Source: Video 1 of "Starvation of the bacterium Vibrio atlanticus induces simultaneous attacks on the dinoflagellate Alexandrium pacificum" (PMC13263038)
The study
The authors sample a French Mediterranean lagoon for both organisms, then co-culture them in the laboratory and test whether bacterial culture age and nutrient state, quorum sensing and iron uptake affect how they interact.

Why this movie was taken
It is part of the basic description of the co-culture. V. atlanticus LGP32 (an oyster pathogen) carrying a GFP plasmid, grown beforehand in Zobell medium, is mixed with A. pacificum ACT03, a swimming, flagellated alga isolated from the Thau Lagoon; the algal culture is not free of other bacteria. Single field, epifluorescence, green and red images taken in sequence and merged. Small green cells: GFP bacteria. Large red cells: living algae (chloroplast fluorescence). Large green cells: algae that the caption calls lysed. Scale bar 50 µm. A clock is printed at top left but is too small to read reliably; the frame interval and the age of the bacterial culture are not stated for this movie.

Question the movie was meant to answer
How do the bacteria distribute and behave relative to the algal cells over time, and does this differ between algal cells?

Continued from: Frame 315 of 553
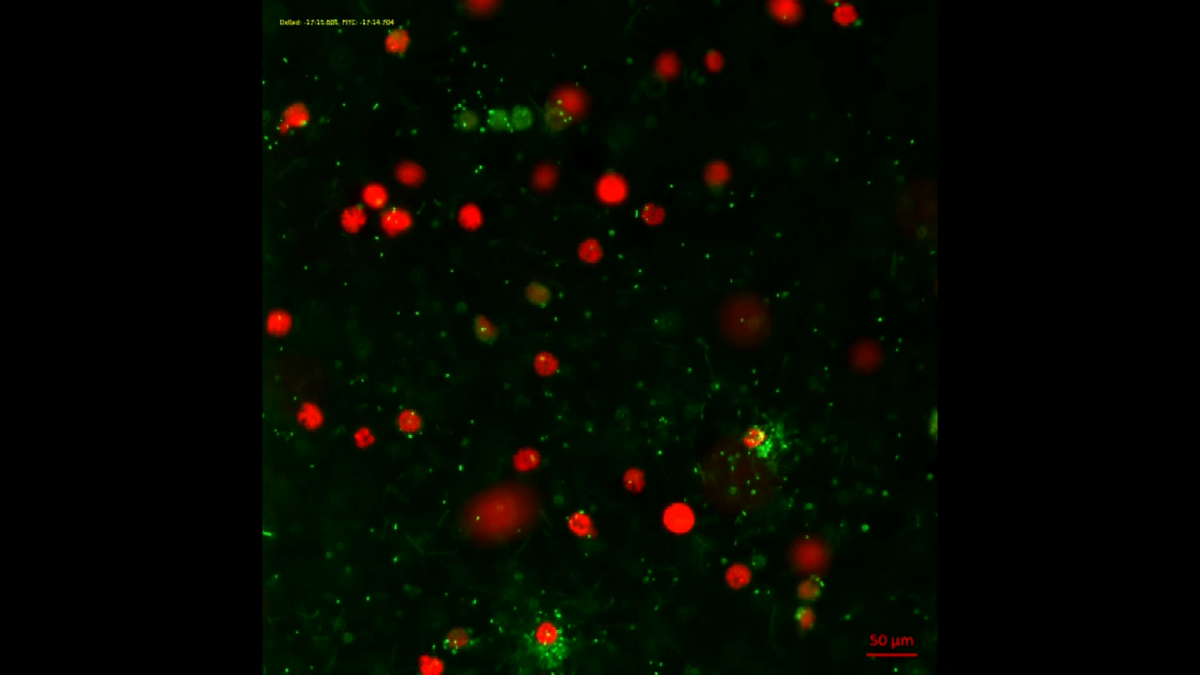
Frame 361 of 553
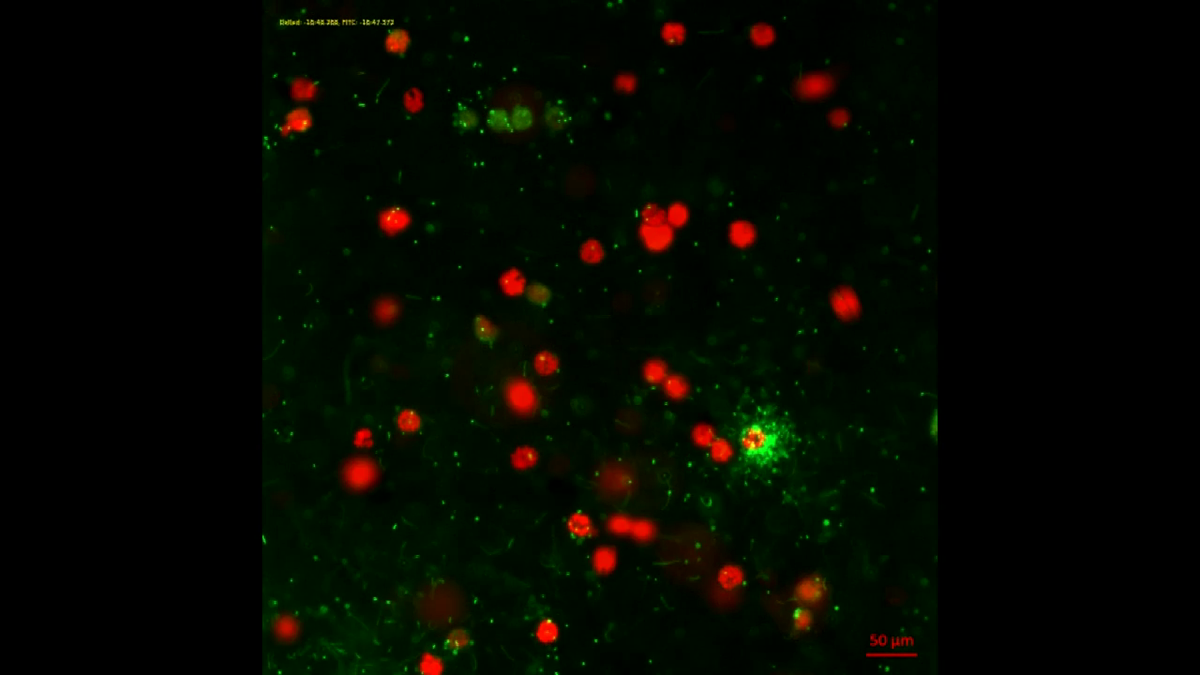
The vibrios turn the fourth gathering into a full swarm while the third disperses. In about 27 seconds, if the clock is read correctly, the patch on the alga's flank thickens, then spreads into a halo roughly 100 µm across that surrounds the host but stays densest on its original side. Vibrios elsewhere do not divide this fast, so recruitment explains the growth. The lasting asymmetry again suggests a local leak, probably still active, since a single brief pulse should fade within seconds.

The host changes as the swarm grows: it widens from about 18 to 22 µm and its chlorophyll signal strengthens. The response now repeats in each swarmed alga, while unswarmed still algae stay constant, so it is probably linked to the attack or to the leak that draws it.

Swimming algae, including a joined pair, come right beside the swarm without scattering it or visibly acquiring a coat of vibrios. Proximity alone therefore does not cause colonisation; the still host probably differs in what it releases or in lacking flagellar flow.

The third swarm thins steadily to a few nearby bacteria, leaving its alga wider and brighter than before and still in place. The pale cells still draw no swarm.

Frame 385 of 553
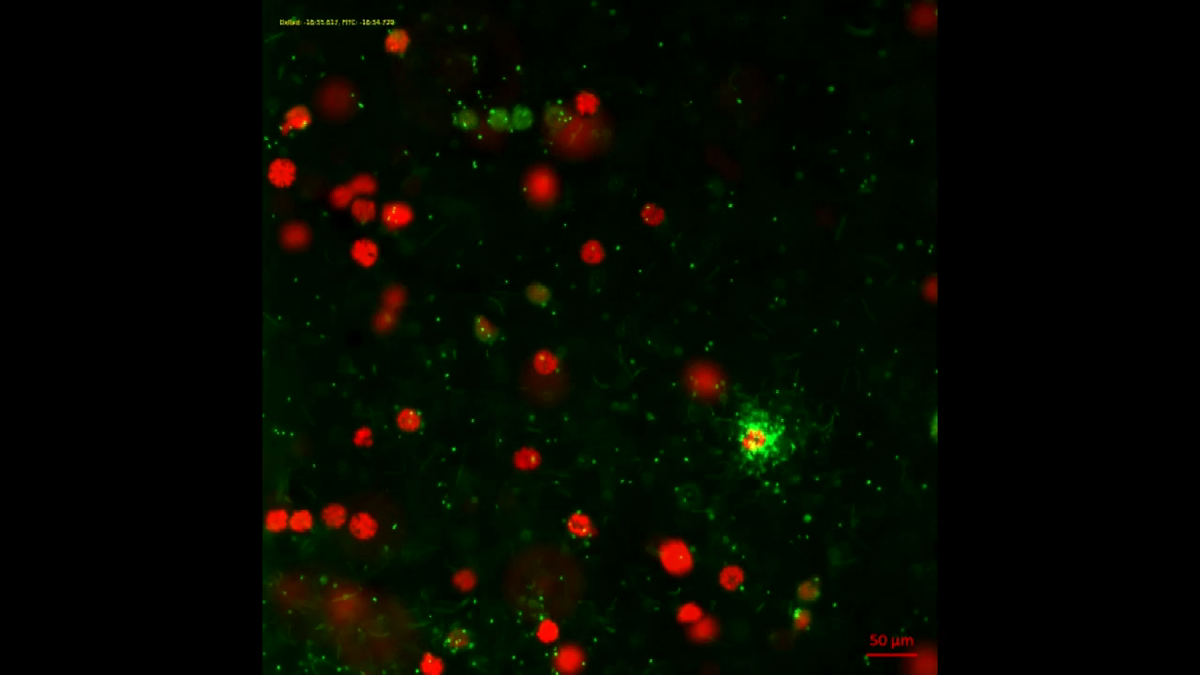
The fourth swarm persists but stops growing, and its vibrios redistribute around the host. Over about 13 seconds, if the clock is read correctly, the dense mass on the alga's flank gives way to a more even, patchy gathering that wraps more of the cell, while the outer halo thins slightly. Recruitment and departure are probably now near balance, as expected if the leak is weakening or the attractant has spread around the cell. Adhesion of some bacteria is also possible. The host stays in place with its chlorophyll signal.

The joined pair first stays at the swarm's edge; a swimmer then overlaps its upper side, and both have left while the gathering remains. This again argues that passing flow alone does not disperse vibrios held by an active source.

A swimmer also clears a still alga in the lower part of the field, exposing a dimmer cell with GFP signal beside its neighbour. That is removal of overlap, not visible pigment loss. The four pale cells still draw no swarm.

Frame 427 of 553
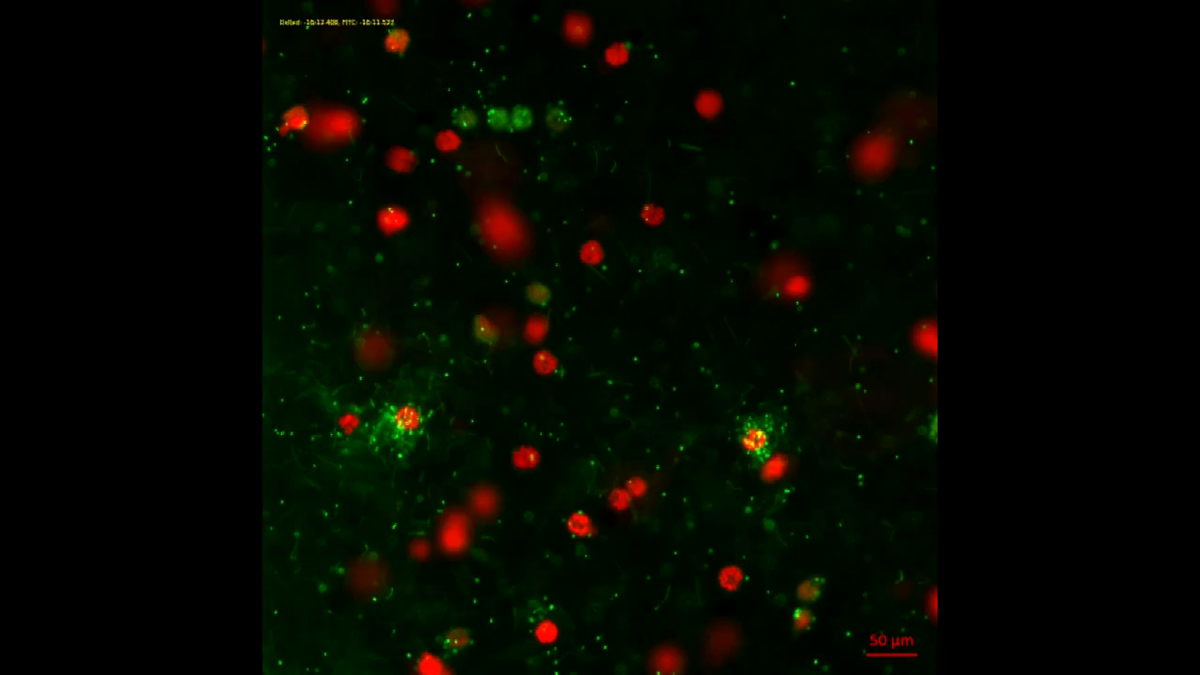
The vibrios shift hosts again: a fifth swarm forms while the fourth disperses. The new host is a still, pigmented alga that already carried a few surface bacteria. Over about 23 seconds, if the clock is read correctly, scattered vibrios gather loosely around it, spread into a broad halo, then concentrate between it and a small neighbouring alga. Streaks in the halo suggest inward swimming, again probably toward a local leak. A swimmer touches or overlaps the host as the halo builds, and the neighbour is pushed about 20 µm aside; contact might have released or mixed attractant, but many similar passes draw no swarm. The fifth host's chlorophyll signal starts to strengthen as the vibrios arrive.

The fourth swarm stays dense for roughly the first third, then loses about half its GFP signal and shrinks to a ring close to the cell. Its host stays wide and bright as the vibrios leave, so the change in the alga outlasts the swarm; a few vibrios probably adhere while most leave as the source fades. Neither host visibly lyses, and the four pale cells remain without a swarm, so recruitment seems to follow release from pigmented cells rather than the lysed state itself.

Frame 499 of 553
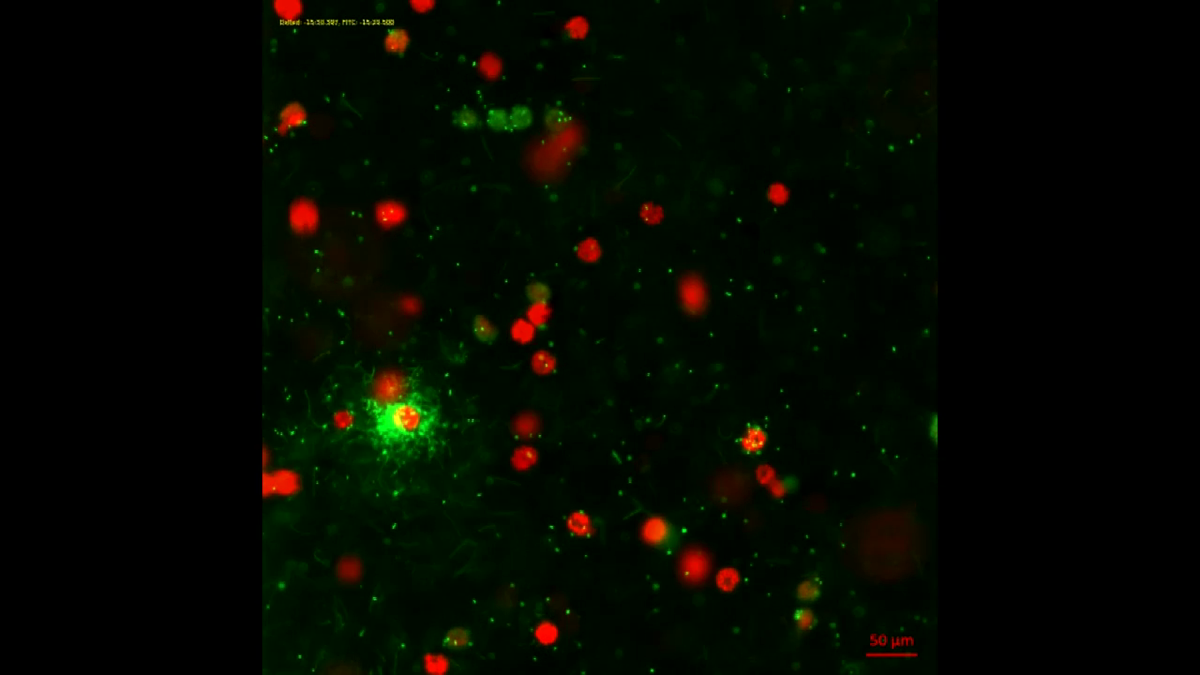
The vibrios turn the fifth gathering into one of the densest swarms so far. Over about 43 seconds, if the clock is read correctly, the loose bacteria first tighten onto the flank of the still alga facing its small neighbour, then thicken steadily. They become a bright mass, with a broad fringe that wraps more of the host by the end. Continued recruitment on one side suggests a sustained local leak, perhaps with some vibrios sticking to exuded material. The neighbour, only about 60 µm away, gains no visible coat, and swimmers reaching the edge do not scatter the swarm.

The host widens from about 23 to 25 µm while its chlorophyll signal strengthens markedly, matching earlier hosts. Swelling or disturbed photosynthesis is the probable reason; a shift in focus is less likely, because still neighbours do not change.

Around the fourth host, the halo clears within the first half, leaving vibrios close to its surface; that alga stays wide and bright. This supports departure of most recruits and adhesion of a few.

GFP-channel bodies beside some swimmers are probably algae that moved between the two sequential exposures, which weakens the earlier suggestion that such signal marks attached bacteria. The pale cells still draw no swarm.

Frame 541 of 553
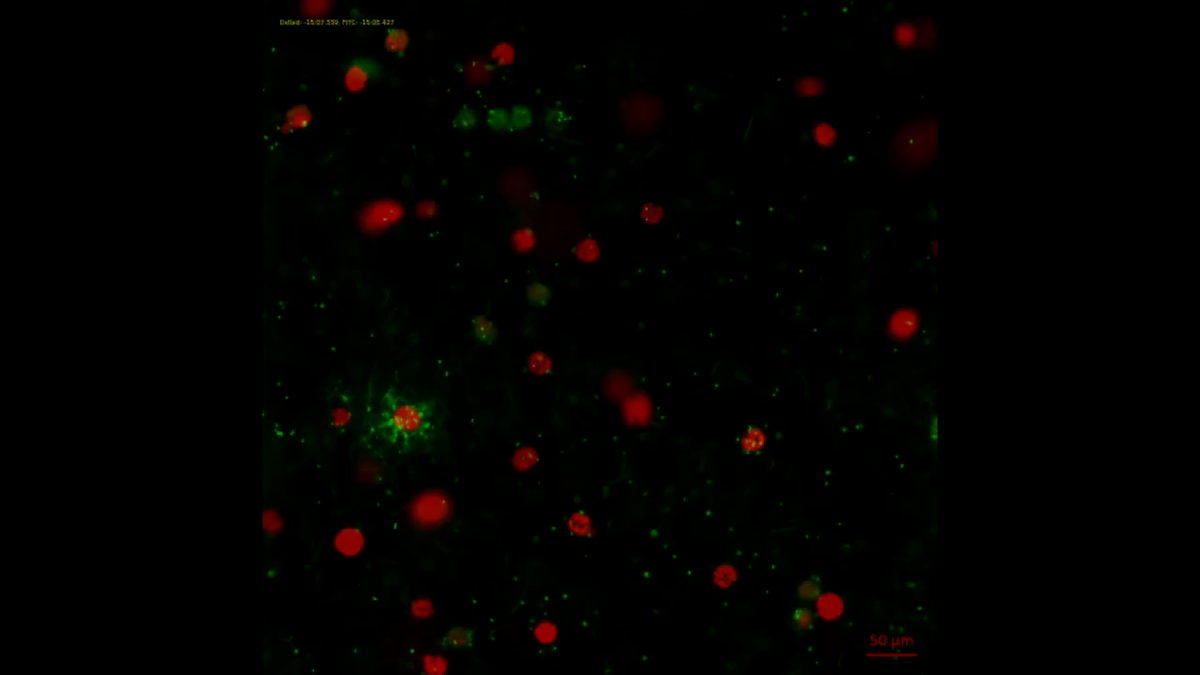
The vibrios loosen the fifth swarm, repeating the rise and fall seen around earlier hosts. Over about 23 seconds, if the clock is read correctly, the dense one-sided mass holds at first, then breaks into patches and finally into short, spoke-like groups around the still alga. The last view is dimmer overall, even its scale bar, so it exaggerates the loss, but the loosening is clear before that. The leak is probably weakening, letting bacteria swim off. The spokes could be swimming tracks, or bacteria held on strands of exuded material.

The host keeps its place and chlorophyll signal, so a dense swarm again passes its peak without visible lysis; less obvious damage cannot be excluded. The fourth host still carries surface vibrios long after its halo left, which supports lasting adhesion.

Departing swimmers expose a still alga with weak chlorophyll and GFP-channel signal, perhaps a degrading cell. Like the four pale cells, it draws no swarm.

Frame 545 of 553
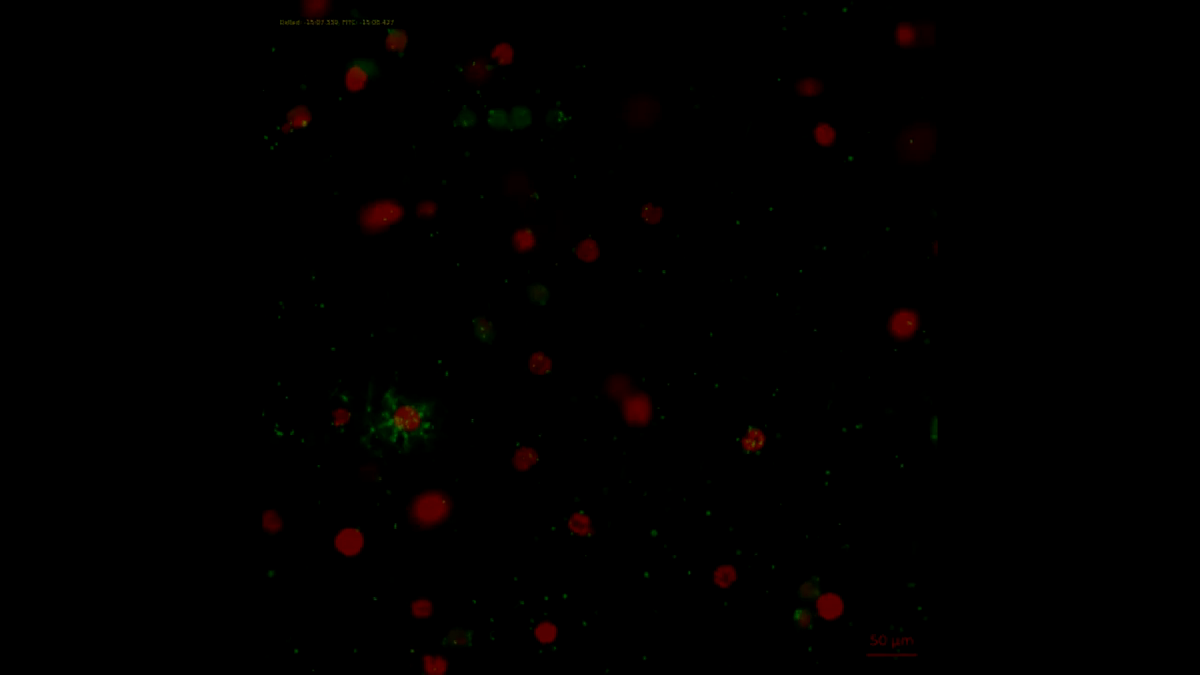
The system shows no new behaviour here, because the movie is fading out on a single held image. Even the swimming algae, which usually change place within seconds, stay fixed along with every loose vibrio, and the printed clock does not advance. The weaker GFP and chlorophyll signals therefore report neither departing bacteria nor algae losing pigment, and the fixed positions are not evidence of adhesion.

The state held is the one already described: the fifth swarm surrounds its pigmented host in short spokes, so its dispersal is still incomplete. If the clock is read correctly, the two channels were exposed about one second apart, long enough for a swimming alga to move a body length or more. That supports reading the GFP-channel body beside a pigmented swimmer as the same alga caught twice, rather than as attached vibrios.

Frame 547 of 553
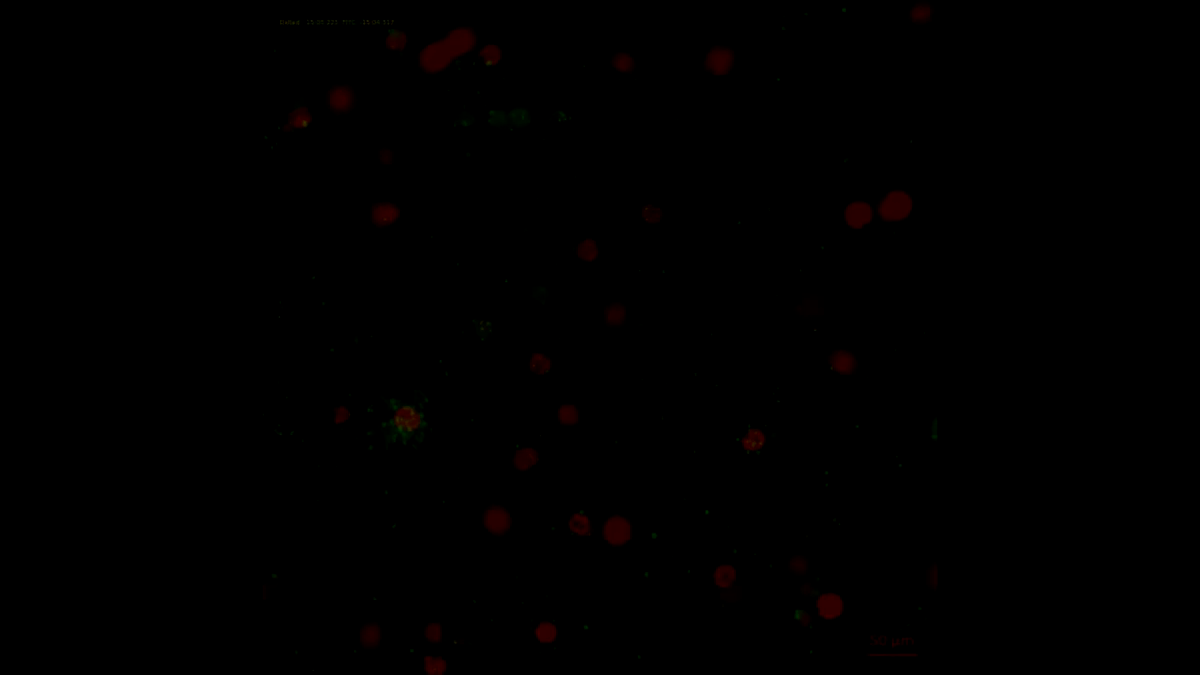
The fifth swarm is still dispersing in this new exposure, about two seconds later by the barely legible clock. Around the still alga, the vibrios' radiating spokes give way to separate, smaller groups close to the host. The fade deepens the dimming, but the changed arrangement is real. Strands of exuded material should keep their shape longer, so the spokes were more likely vibrios in motion, leaving as the leak weakens. The host remains in place with its chlorophyll signal.

Swimming algae rearrange completely, and a joined pair appears near the four pale cells, while the fourth host keeps its place and surface vibrios. This again separates lasting attachment to still cells from transient recruitment. The GFP-channel body beside an earlier swimmer has gone, consistent with an alga caught between exposures. The pale cells still draw no swarm.

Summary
Motile *V. atlanticus* patrols the water and repeatedly masses around individual *A. pacificum* cells that have stopped swimming, probably by chemotaxis toward local leaks. By the barely legible clock, the movie spans about five minutes, too short for division to explain the swarms. Times count from frame 11.

- First swarm: present at the start, masses briefly on the neighbouring alga at about 0.7–0.9 min, almost gone by about 1.5 min.
- Second: begins near 0.5 min, peaks near 1.4 min and is a remnant by 1.9 min.
- Third: begins near 2.2 min, peaks near 2.6 min and has dispersed by 3.3 min.
- Fourth: begins near 2.7 min, is full from about 3.3 to 3.6 min, halved by 3.9 min.
- Fifth: builds from about 3.7 min, peaks near 4.6 min and is still loosening at 5 min.

Most recruits leave, while a few vibrios often stay on the surface. Every swarmed host that can be followed stays pigmented but changes: hosts two to five widen (about 18 to 25, 17 to 21, 18 to 22 and 22 to 25 µm) and their chlorophyll signal strengthens as the swarm grows, then stays high after the vibrios thin. The first host also widens, from about 18 to 22 µm. Swimming algae pass close by without gaining swarms.

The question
The movie answers the distribution question clearly and the consequences only partly. Vibrios do differ between algae. They swarm around some still, pigmented cells (frames 11, 307, 427, 499), persist in small numbers on other still cells, and rarely seem to accompany swimmers. The four pale, presumably lysed cells carry bacteria but never draw a swarm. Successive swarms rise and fall on different hosts (frames 109–207, 277–361, 301–427, 385–547).

Swarming coincides with a lasting change in the host, but the movie does not show that the vibrios stop or lyse algae. Hosts two to five were still before their swarms and none bursts. Unlabelled bacteria, unseen earlier contacts and the lack of a vibrio-free control leave cause and order open.

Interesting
1. *Swarmed algae swell and brighten.* Unswarmed still algae keep a constant width and signal, and the brightening outlasts the swarm, so neither general drift nor bacterial light explains it. In Video 2 of the same paper, two swarmed algae also brighten by about 40–50% while an unswarmed one does not. Swelling, disturbed photosynthesis or shedding of the theca could contribute; other algicidal bacteria make *A. pacificum* shed its theca [PMC9605167], though over hours. Sure of the pattern, unsure of the mechanism or whether it precedes the leak. Test: membrane-integrity dye, photosynthetic yield and focus stacks during a swarm.

2. *Pigment fades beside the first swarm.* The still neighbour on which the first cloud last massed begins to fade about half a minute later and loses over 60% of its chlorophyll signal by the end without changing place, vibrios on its surface. At least two other still algae fade by about 40% without a swarm in view, while several stay constant, so general bleaching is unlikely. Degradation after attack is probable for the first; light damage to weakened cells is possible. Test: vibrio-free and illumination controls.

3. *Swarms are one-sided, brief and staggered, and differ from attachment.* Each host may leak locally at its own moment, while some still algae keep surface vibrios without a swarm and the pale cells draw none, perhaps being drained. Fairly sure of the pattern. Test: non-chemotactic or adhesion mutants, attractant from a micropipette, and freshly lysed versus aged algae.

